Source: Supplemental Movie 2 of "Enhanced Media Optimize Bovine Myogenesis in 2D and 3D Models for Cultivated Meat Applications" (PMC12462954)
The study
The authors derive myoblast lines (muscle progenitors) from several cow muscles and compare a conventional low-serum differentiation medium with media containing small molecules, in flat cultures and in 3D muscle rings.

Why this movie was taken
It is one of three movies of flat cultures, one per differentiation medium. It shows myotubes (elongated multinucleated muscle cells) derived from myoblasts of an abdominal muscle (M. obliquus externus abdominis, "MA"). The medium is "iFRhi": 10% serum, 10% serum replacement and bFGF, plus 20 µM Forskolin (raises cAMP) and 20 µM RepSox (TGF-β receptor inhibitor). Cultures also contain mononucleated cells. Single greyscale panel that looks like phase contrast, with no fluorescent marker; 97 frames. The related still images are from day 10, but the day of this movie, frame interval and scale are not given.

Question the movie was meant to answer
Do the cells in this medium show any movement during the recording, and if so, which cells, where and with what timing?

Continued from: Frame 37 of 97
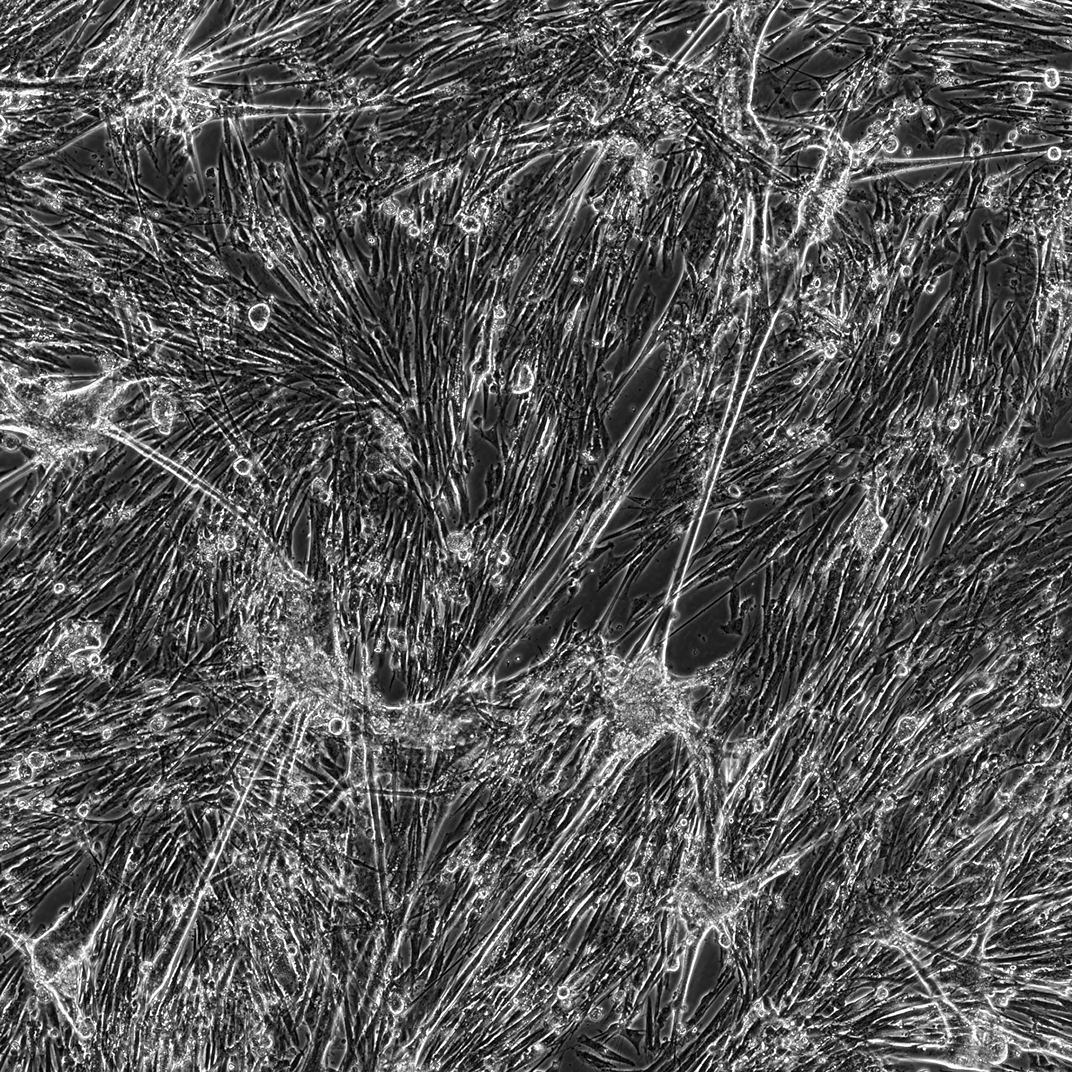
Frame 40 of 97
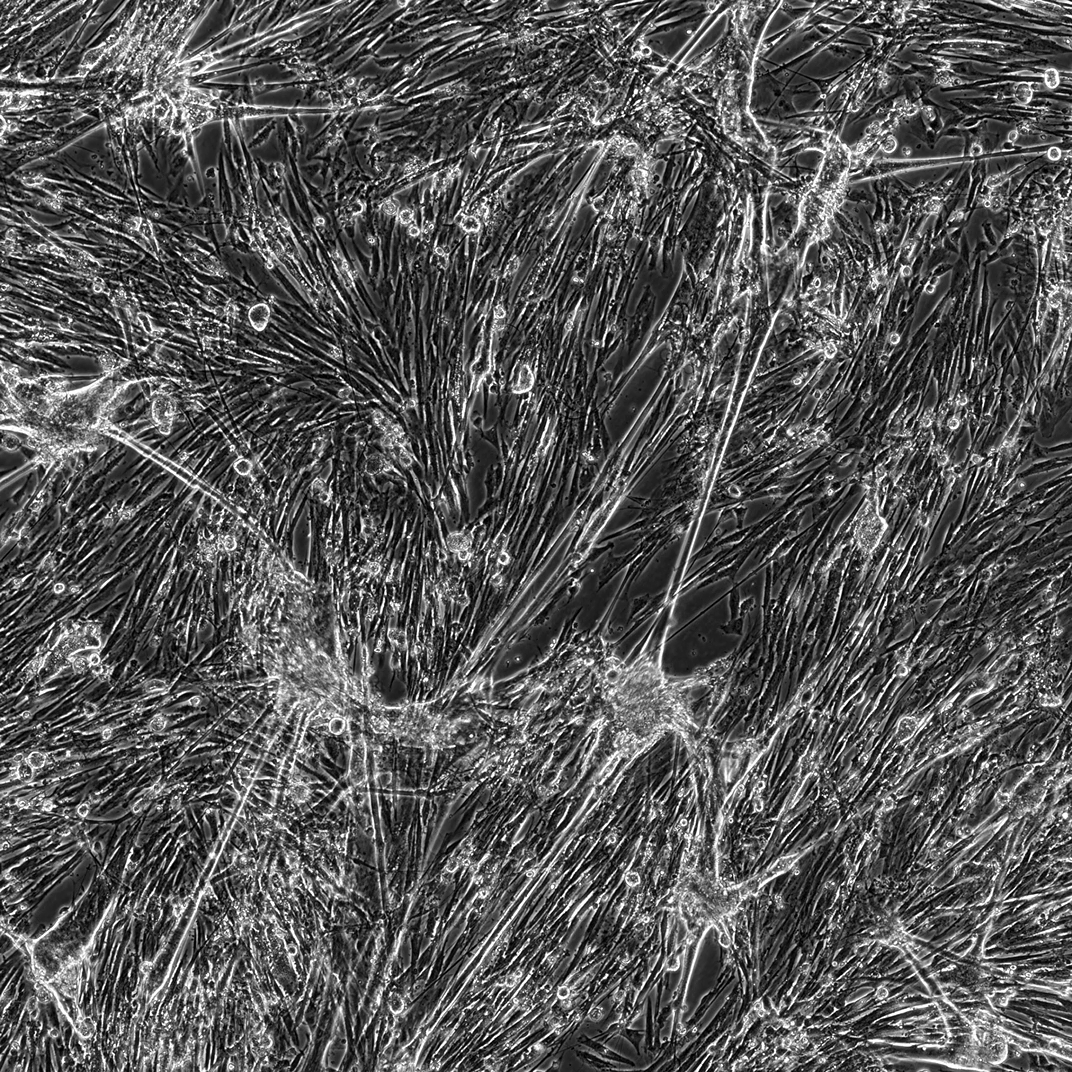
Myotubes linked to the two central clumps have rested briefly and fired again. At frames 38 and 39 both clumps are still and as far apart as at frames 3 and 4, the first full rest since then. By frame 40 they have jumped toward each other, carrying the cable's attached end, and their fine texture is softened and slightly streaked. Nearby rounded and spindle cells stay sharp and in place, so part of the stroke falls within that exposure. The third clump, at the far end of the long cable, moves in the same frame.

Rapid onset from a still baseline fits a calcium-triggered twitch much better than slow remodelling. Because the resting position is the wide-apart one and both clumps move inward from it, active shortening of myotubes within the clumps and their bridge is the likely cause; relaxation of outer fibres would not be expected to start so abruptly from rest. The three clumps start within the same frame, so excitation or force must link them faster than the sampling can resolve. Mononucleated cells in the surrounding sheet show no clear crawling.

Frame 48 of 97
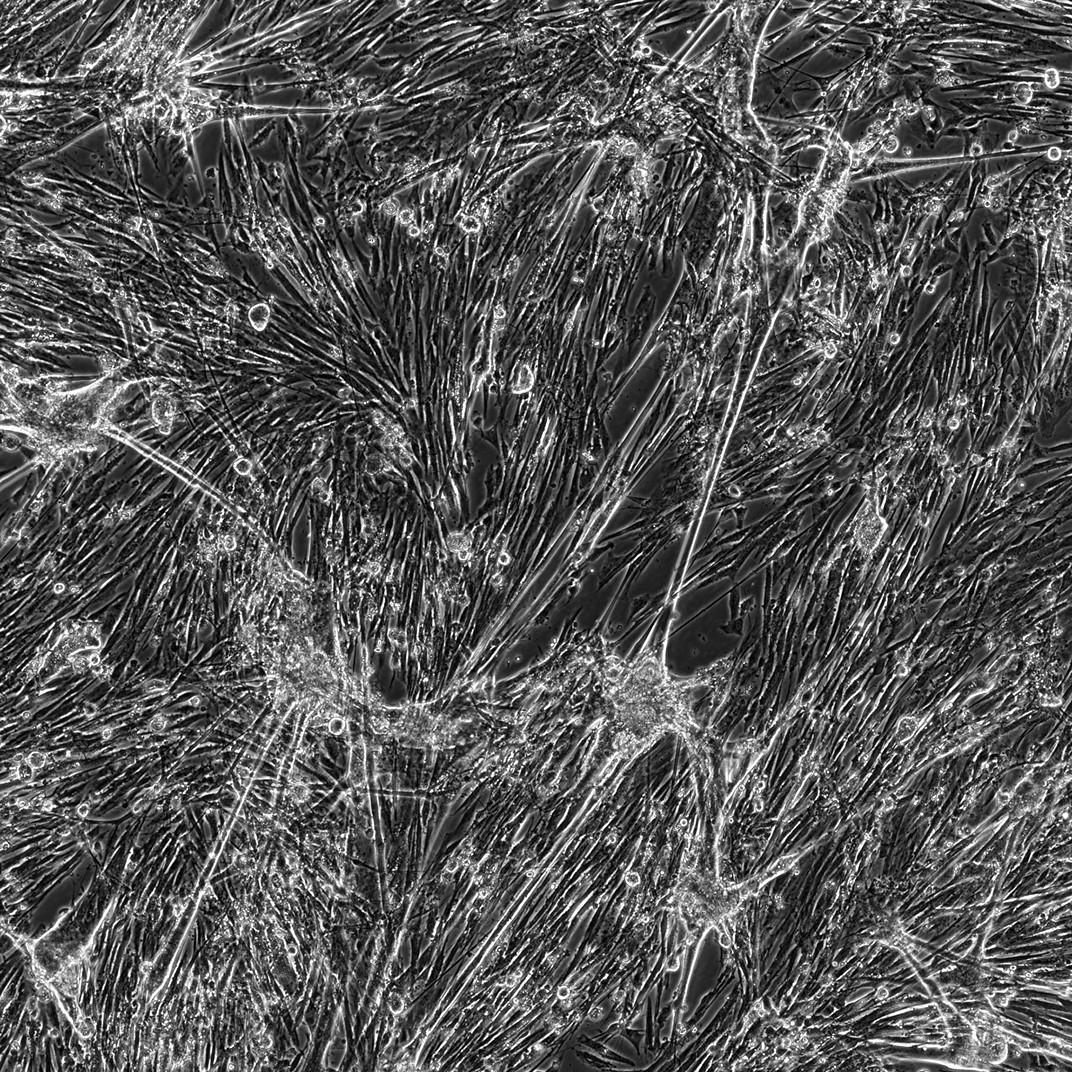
Myotubes linked to the central clumps fire a second, shorter bout and then relax. The contraction that began at frame 40 deepens at frame 41, when the clumps sit closer together than at any earlier point; the upper edge of the clump at the cable's foot has moved by about 0.9% of the field's width. They slacken at 42, draw together at 43, smear at 44 while still largely contracted, ease at 45, contract again at 46, and by frame 48 are almost fully apart. The third clump, at the far end of the long cable, follows nearly the same sequence. Nearby rounded and spindle cells stay in place.

Repeated inward strokes from a slack position fit cycles of calcium release and reuptake, with the stretched tissue supplying the recoil. The smear at frame 44 is one stroke of this bout caught in mid-motion, not an isolated event, so counting smears alone would miss most of the contractions. Activity therefore comes in bouts separated by rest. Joint movement again fits coupling of the clumps, mechanical or electrical. Mononucleated cells in the surrounding sheet show no clear crawling.

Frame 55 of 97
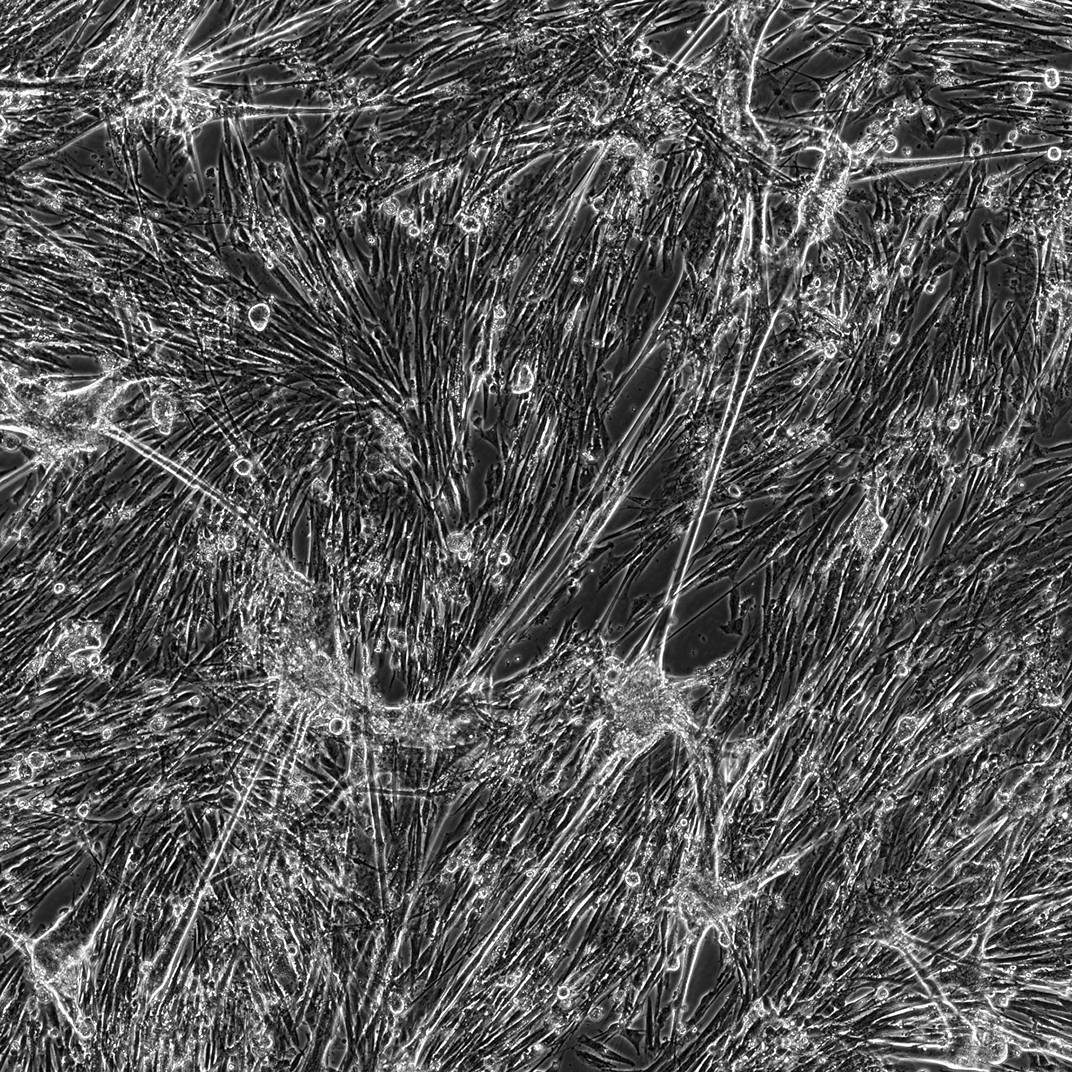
Myotubes at the far end of the long cable fire first, and those of the central clumps follow. The central clumps are at rest through frames 49 and 50, but the third clump, at the cable's far end, already smears at frame 50. By frame 51 the central clumps have drawn together. All three are back near rest at frame 52, the central clumps smear at 53 with the third clump already well displaced, and by frame 55 they are sharp and again fully drawn together. Nearby rounded and spindle cells stay sharp and in place.

A clump that merely tugged its partners through the cable should move them as it moves itself, so the still central clumps at frame 50 argue for spreading excitation, or for a contraction triggered by the first pull. The delay may be only a fraction of a frame, since the third clump was caught in mid-stroke. In rat myotube cultures, bursts of action potentials occur together across the dish, suggesting that myotubes can be electrically interconnected [PMC5095645]. The smear in the central clump away from the cable runs in streaks, as expected if sarcomere shortening drags it along one axis. Mononucleated cells show no clear crawling.

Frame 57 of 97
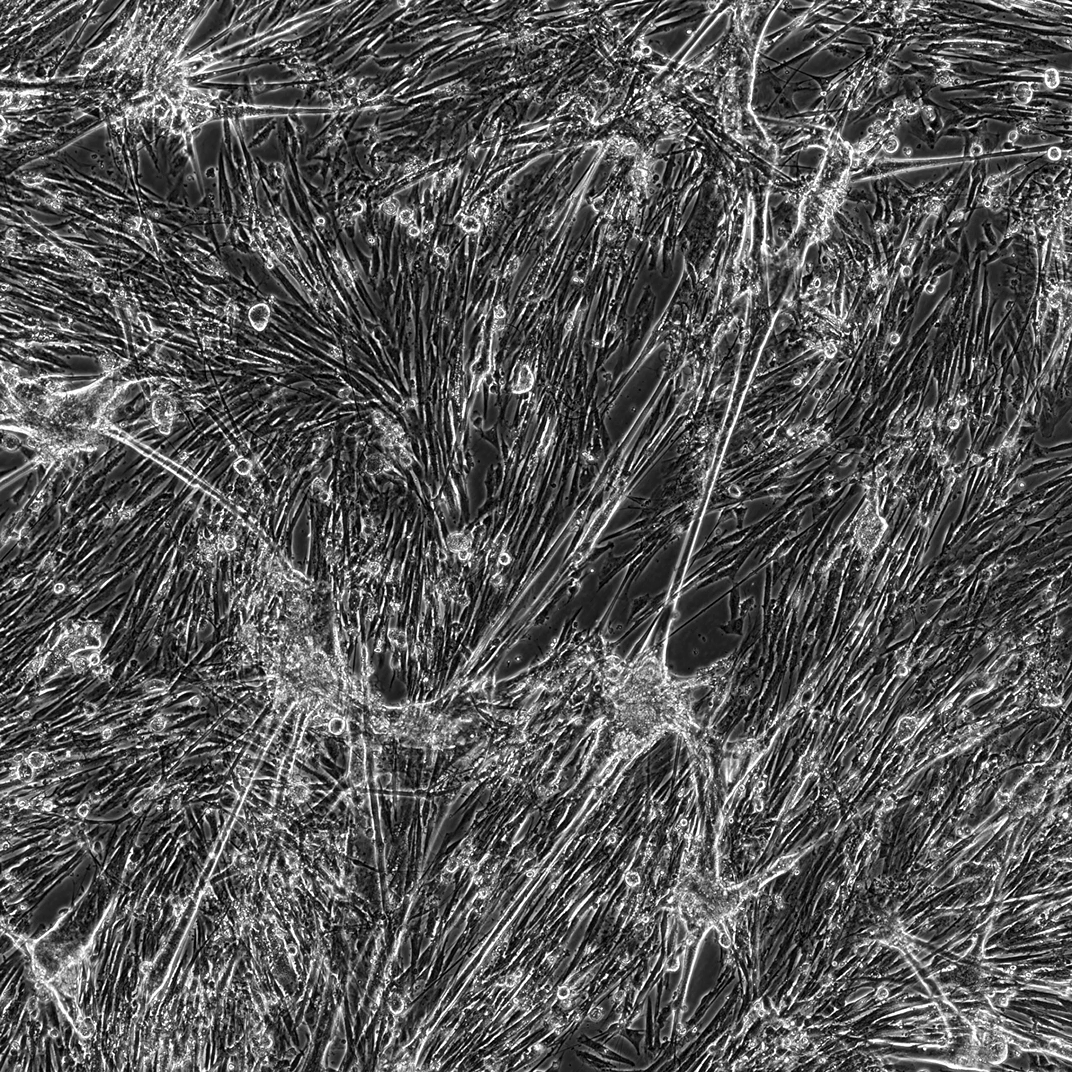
Myotubes around the two central clumps have relaxed after the contraction at frame 55. Both clumps move most of the way apart by frame 56 and sit at their wide-apart resting position at frame 57, the clump at the foot of the long cable carrying the cable's attached end back with it. The third clump, at the far end of the cable, returns in step. All stay sharp, and nearby rounded and spindle cells keep their places.

This is the same position the tissue held at frames 3 and 4, 38 and 39, and 49. Returning to one reproducible place marks it as the passive, relaxed length of the network: calcium is probably back in the sarcoplasmic reticulum and the elastic matrix and cables set the spacing. Outer fibres actively pulling the clumps apart would be unlikely to stop at the same point each time. The full, quick return argues against lasting remodelling, and mononucleated cells show no clear crawling.

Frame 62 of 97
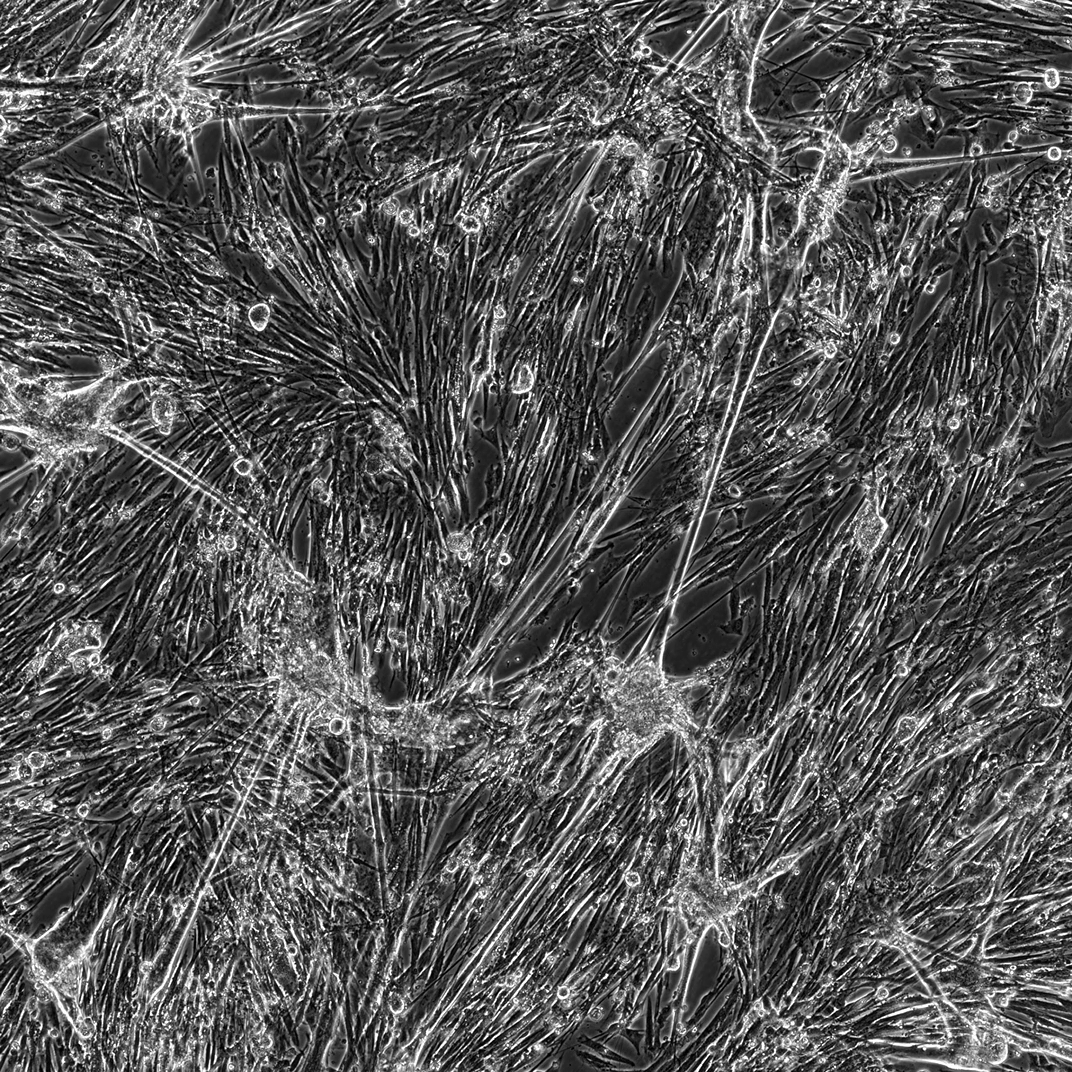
Myotubes across the connected clumps start another full contraction after a short rest, again led from the far end of the long cable. The central clumps stay at their resting position through frame 60, but the third clump, at the cable's far end, already smears at frame 60. The central clumps draw together at frame 61 and further at 62, when their displacement matches the stronger contractions before it. Nearby rounded and spindle cells keep their places.

The convergence of both clumps from a still baseline fits shortening of myotubes within them and in the bridging tissue. That they stay sharp means only that little of the stroke fell within an exposure, so this is not a weaker kind of activity. The third clump has now been caught moving ahead of the central pair twice, at frames 50 and 60, with the pair still at rest. A trigger near the far end of the cable, spreading along the connected myotubes, is probably the simplest reading; a pull that sets off the stretched partner is also possible. Mononucleated cells show no clear crawling.

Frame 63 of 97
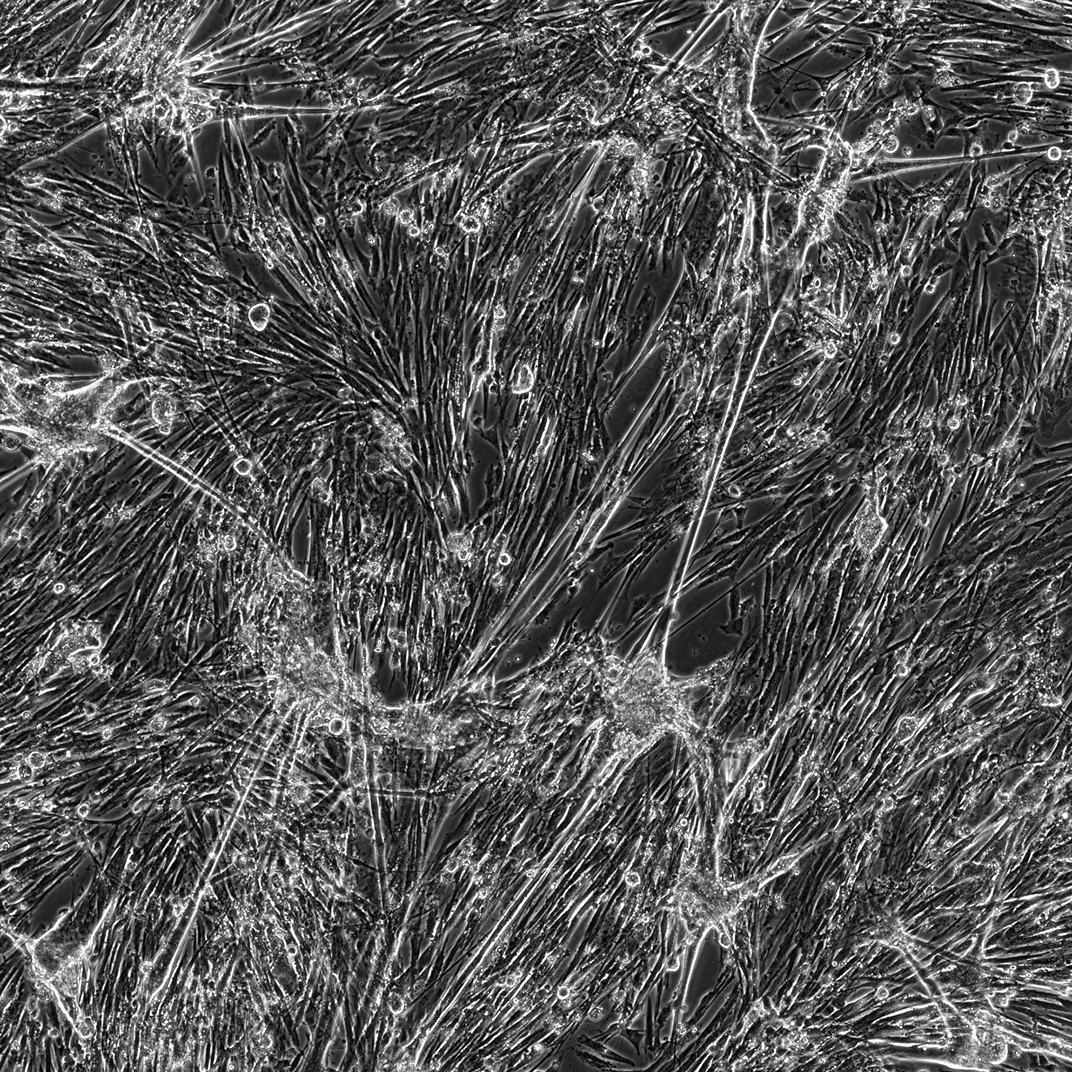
Myotubes around the two central clumps have relaxed within one frame. Fully drawn together at frame 62, both clumps are most of the way back apart at frame 63, and the cable's attached end returns with the clump at its foot. The third clump, at the far end of the long cable, lets go in the same frame. Rounded and spindle cells nearby stay in place.

The clumps took about two frames to come together and one to separate, but strokes this close to the frame interval are poorly resolved, so the difference may not be real. Since both clumps move outward together toward their known resting position, calcium reuptake and elastic recoil explain the return better than an active twitch of outer fibres. A small residual approach remains, as after several earlier contractions. Mononucleated cells show no clear crawling.

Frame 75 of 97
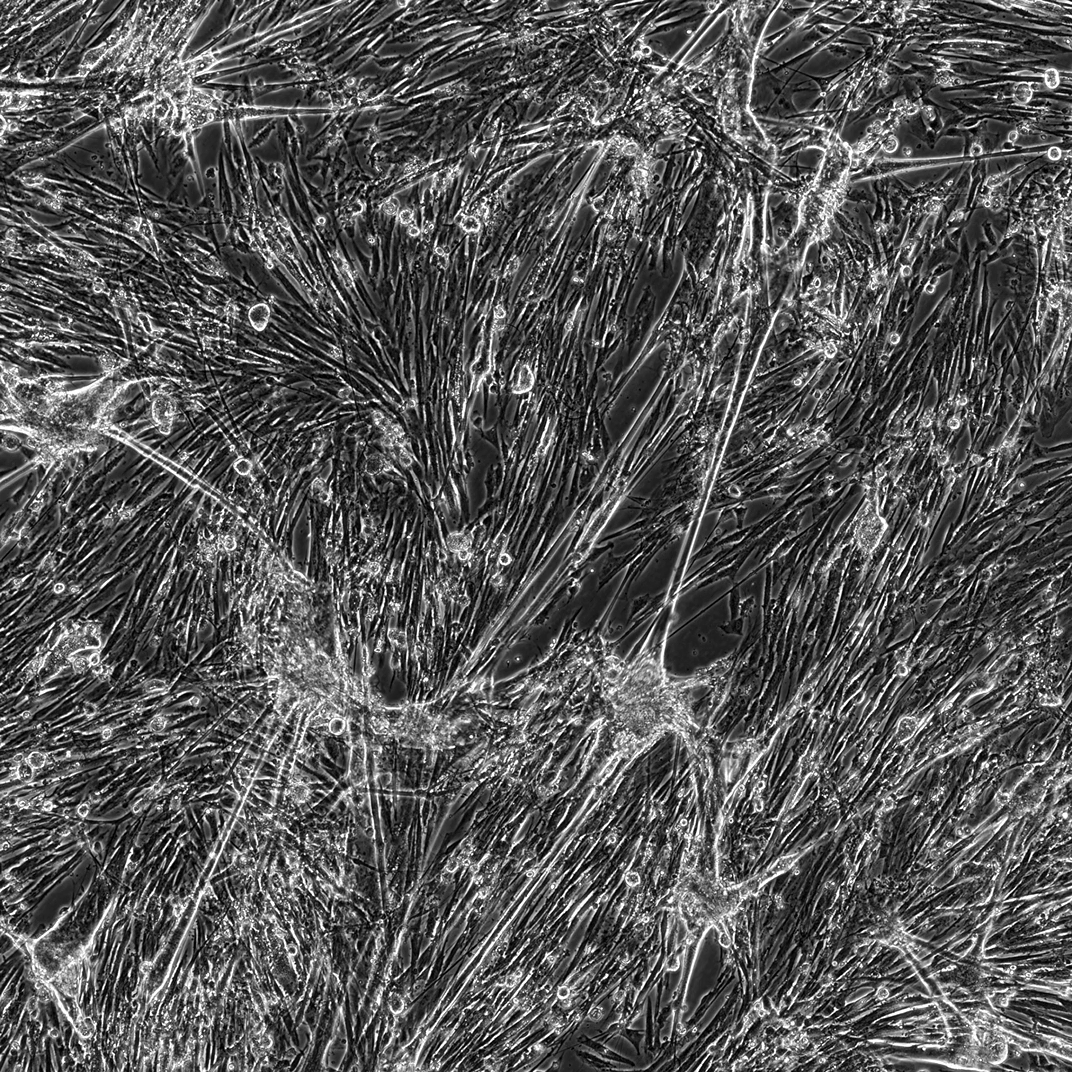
Myotubes linked to the central clumps fire in two further bouts here, with a short rest between. The third clump, at the far end of the long cable, smears at frame 64 and the central pair draws together at 65 and 66, then relaxes by 67 to 69. At frame 69 the third clump smears again while the pair is still at rest, and the pair contracts from frame 70. It smears at 71, the clump away from the cable breaking into streaks, is strongly drawn together at 73, slackens at 74 and is partly contracted again at 75. Rounded and spindle cells nearby keep their outlines and places.

The smear at frame 71 is one stroke within a bout, as expected if sarcomere shortening drags the clump along one axis during the exposure. With frames 50 and 60, this makes the third clump the first to move in several bouts, strengthening the idea that excitation often starts near it and spreads. The separate clump with radiating cables shifts along its cables again from about frame 70 and is still displaced at 75; it has kept its own timing, so not all myotubes in the field are coupled. Mononucleated cells in the surrounding sheet show no clear crawling.

